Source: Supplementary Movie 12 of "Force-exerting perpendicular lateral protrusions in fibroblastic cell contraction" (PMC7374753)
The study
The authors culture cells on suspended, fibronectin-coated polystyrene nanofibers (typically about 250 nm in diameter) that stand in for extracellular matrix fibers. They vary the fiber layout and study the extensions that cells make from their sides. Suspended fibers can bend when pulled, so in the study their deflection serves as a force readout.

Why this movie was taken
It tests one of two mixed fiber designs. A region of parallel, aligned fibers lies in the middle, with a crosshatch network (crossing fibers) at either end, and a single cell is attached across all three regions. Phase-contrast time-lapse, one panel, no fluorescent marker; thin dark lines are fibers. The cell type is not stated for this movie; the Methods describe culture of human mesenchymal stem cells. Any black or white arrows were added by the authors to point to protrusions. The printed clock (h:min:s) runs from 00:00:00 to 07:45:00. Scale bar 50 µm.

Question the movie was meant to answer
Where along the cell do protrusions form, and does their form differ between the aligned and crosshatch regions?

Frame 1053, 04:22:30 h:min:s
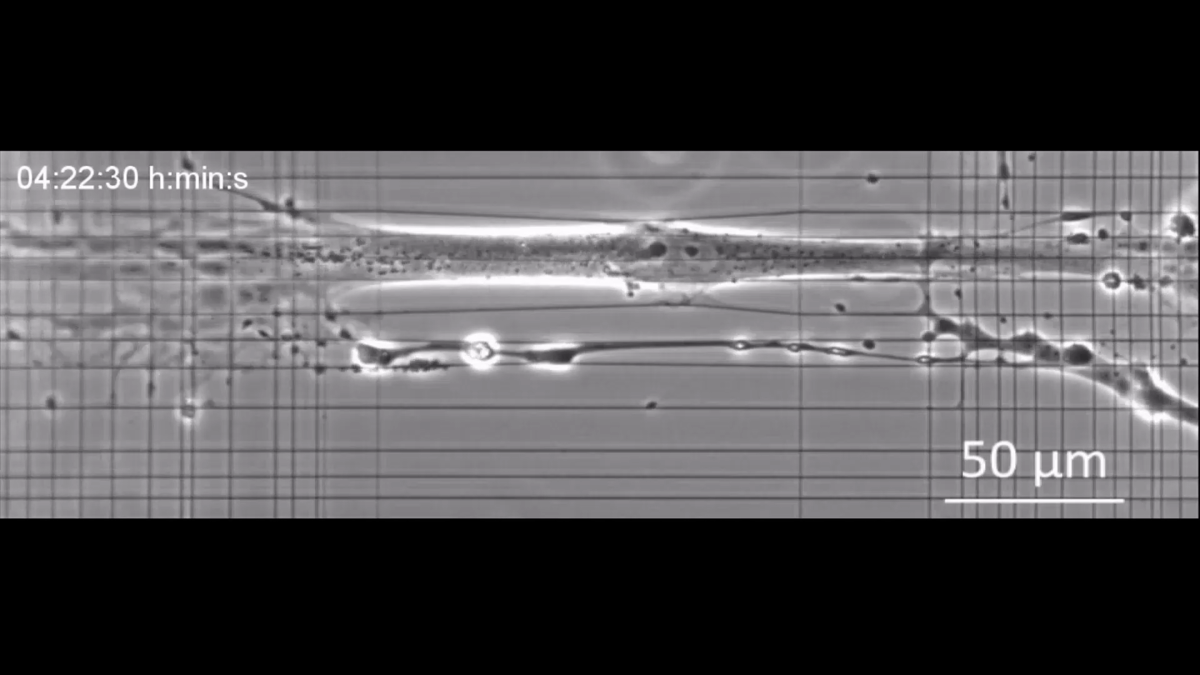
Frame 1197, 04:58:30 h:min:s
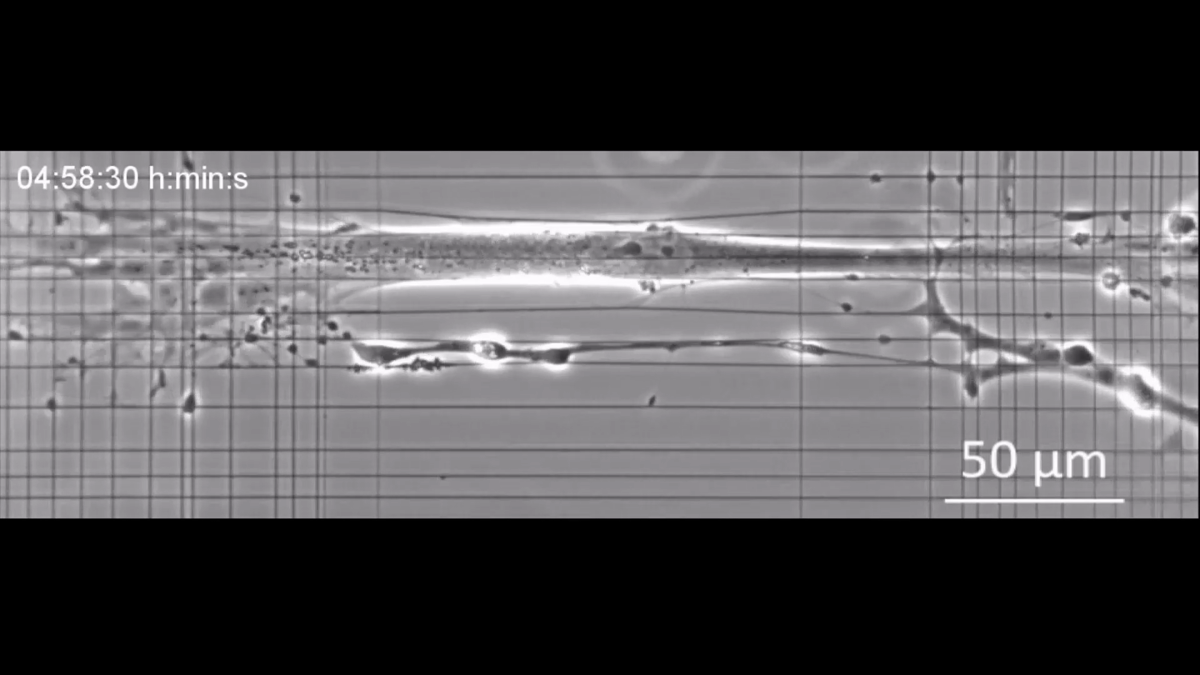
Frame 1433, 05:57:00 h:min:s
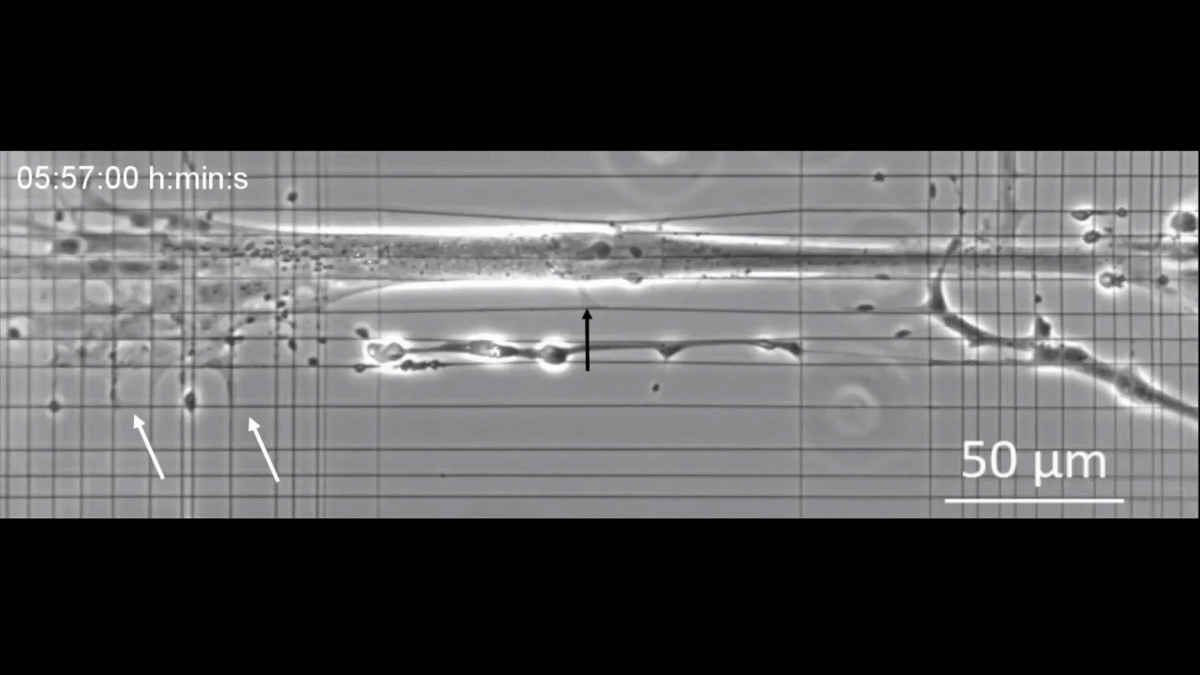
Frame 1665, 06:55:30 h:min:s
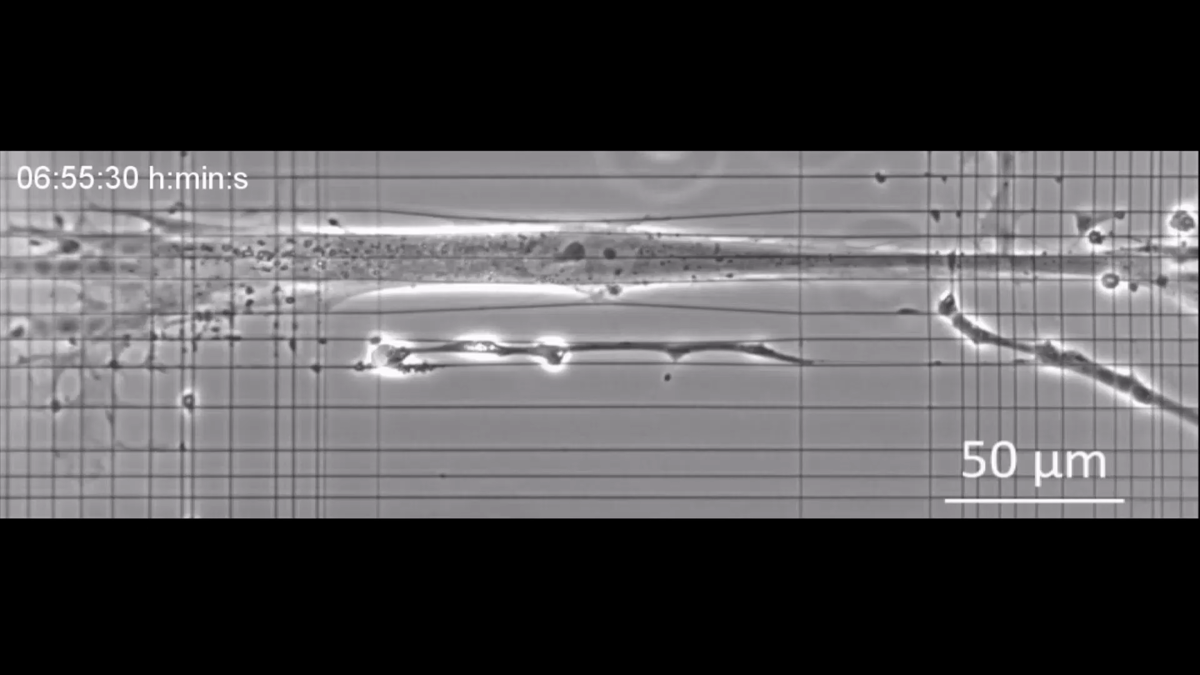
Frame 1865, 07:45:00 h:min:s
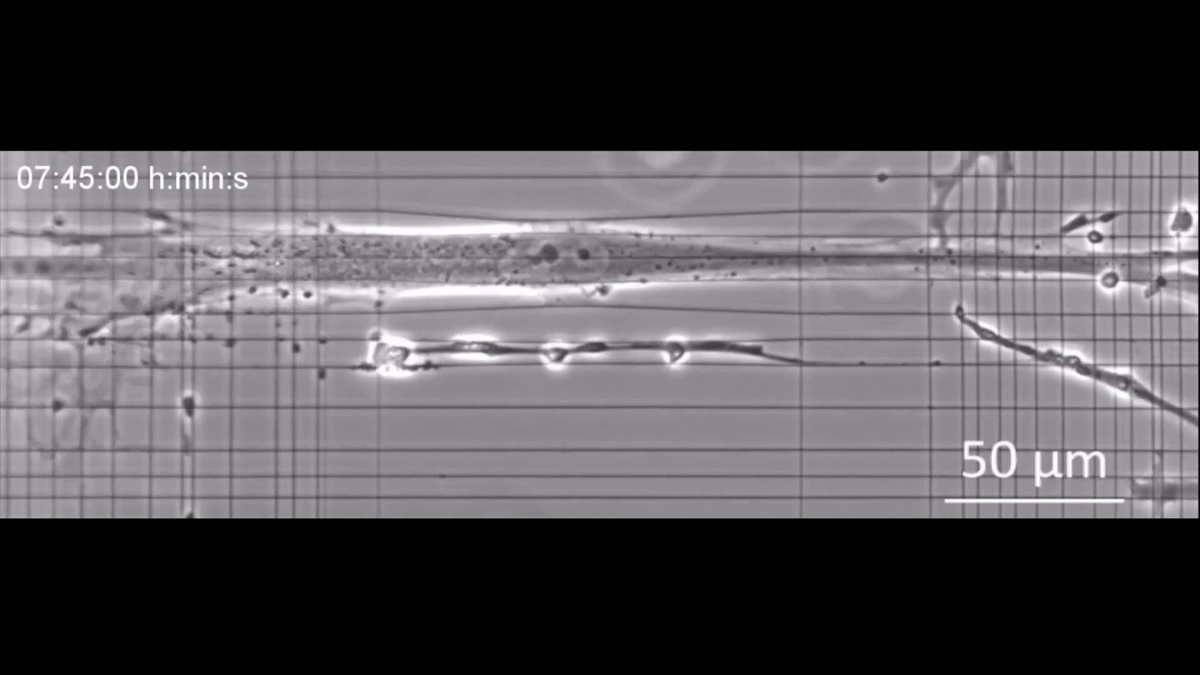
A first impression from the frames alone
Severing cord appears to reel in a small particle across an open gap, using a spur with no visible thread. Seen: a small dark dot sits on the parallel fiber below the cord for hours. After roughly 300-345 min it lies above that fiber and closer to the cord in successive frames. The cord grows a triangular spur that points at the dot. By about 426 min the dot is just under the spur, and by about 451 min the spur has become a rounded bead and no separate dot is evident. Inference: a tether too thin for phase contrast joins the spur to the dot and shortens, so a nearly or fully severed process would still pull on and collect objects from a neighboring fiber. The notes describe the spur and its rounding into a bead but not the dot. Loose debris drifting is the main alternative, and positions come from low-resolution sheets.

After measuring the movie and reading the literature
Anchored dot peels off, is reeled in
A dark dot on a neighbouring fibre is drawn into a thinning cell strand along a thin thread that can be seen after all; it is most likely the foot of one of the strand's own side extensions being pulled back, though what the dot is made of was not tested.

What cannot be settled comes first: this is one strand in one unlabelled movie, so neither the identity of the dots nor the motor that moves them was tested.

The reader saw a dot leave its fibre and end in a spur on a beaded, thinning cell strand, and guessed at an invisible tether. The movement is real, and the tether is visible.

The dot sits on the lower parallel fibre from the first frames. It stretches into a teardrop from about frame 1100, and from about 1241 a fine dark line runs from its point toward the spur. Contrast on that line reaches about 4 grey levels by 1360-1400 and is absent before 1240. The dot lifts off at about 5 h 40 and reaches the spur at about 7 h 12. Separation falls from 14.5 to 3.2 µm, but not steadily: it re-lengthens from 9.0 to 10.4 µm between frames 1433 and 1517. The fibre bows toward the strand by 0.28 µm while two control fibres stay flat. The bow peaks after the dot visibly leaves and never fully recovers, so it shows load but not a clean release.

All three dots followed in this gap left the lower fibre toward the strand. Dot 2 did so earlier, with a teardrop, a short stalk and a small bow, but no clear upper thread. Dot 3 shows an origin: the strand pushes a sheet down a cross fibre, leaves a foot, and the foot moves back up; it was not followed to merger. Dots near the other process were not tracked, and at least one remained. In 1 of 4 other movies opened, a bead moves along a thread toward its cell.

The simplest account, about 80% likely, is that the dots are feet of the strand's own side extensions, peeled off and withdrawn. Deposit was seen for 1 of 3, so for dots 1 and 2 this is inferred. A captured foreign particle remains possible (about 15%).

The severing claim is narrowed. Two of three dots were withdrawn while the strand was still joined to its cell; only dot 1 moved when the right-hand link was a faint thread.

The source passages read do not mention it, and Fig. 5d(ii) shows the strand unannotated; other figures and two supplementary PDFs were not opened. The nearest paper opened, PMC6689027, shows filopodia withdrawing attached beads at about 3-5 pN or forming bare tethers. What is left as new is the setting. Membrane dye, a laser cut and myosin inhibition would decide ownership and drive.

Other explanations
1. Foreign particle caught by a strand extension and pulled in (the reader's 'collecting objects'). For: looks the same in phase contrast; dots 1 and 2 predate the movie. Against: dot 3 came from the strand; dots deform; no extension was seen reaching dots 1 or 2. About 0.15.
2. Drifting loose debris. Against: about 1 h or more of travel toward the strand, visible thread (dot 1), fibre bowing. About 0.02.
3. Stage drift, splice or display artefact. Some saved frames repeat, but the cross fibre stays near x 800 (SD 0.5 px) and control fibres are flat. Below 0.01.
4. Tether belongs to the central cell. The visible line heads for the spur on the strand, but the part above the upper fibre is hidden by halo. About 0.02.

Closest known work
- NEAREST, opened: PMC6689027. HeLa filopodia attached to fibronectin-coated beads in a laser trap pull with about 3-5 pN, retract and withdraw the bead, or form an actin-free membrane tether. Same: a thin process pulls home what is attached to its tip. Differs: laser trap, myosin X cells, intact cell, foreign bead. Left as new: only the setting (a thinning strand on suspended nanofibres, with fibre bowing).
- PMC11473597 (opened): migrasome review; anchored foci and swellings on retraction fibres. The passages read do not describe retrieval by the parent.
- PMC6750930 (abstract only): macrophage membrane fragments left behind as filopodia retract.
- PMC12341899 (abstract only): enucleated cells still move.
- PMC7374753 (source, passages read): twines attach to neighbouring fibres; late reel-in not found.

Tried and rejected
Loose-debris drift. Whole-field drift as the source of the bow (two control fibres). Dot 1 being unique. On-line thread contrast after frame 1400 is spoiled by strand halo and not used. Absolute force not computed, because fibre tension and modulus were not measured here. Searches 27, 28, 32, 33, 34 and 37 found no paper on retrieval of anchored feet by a severing process.

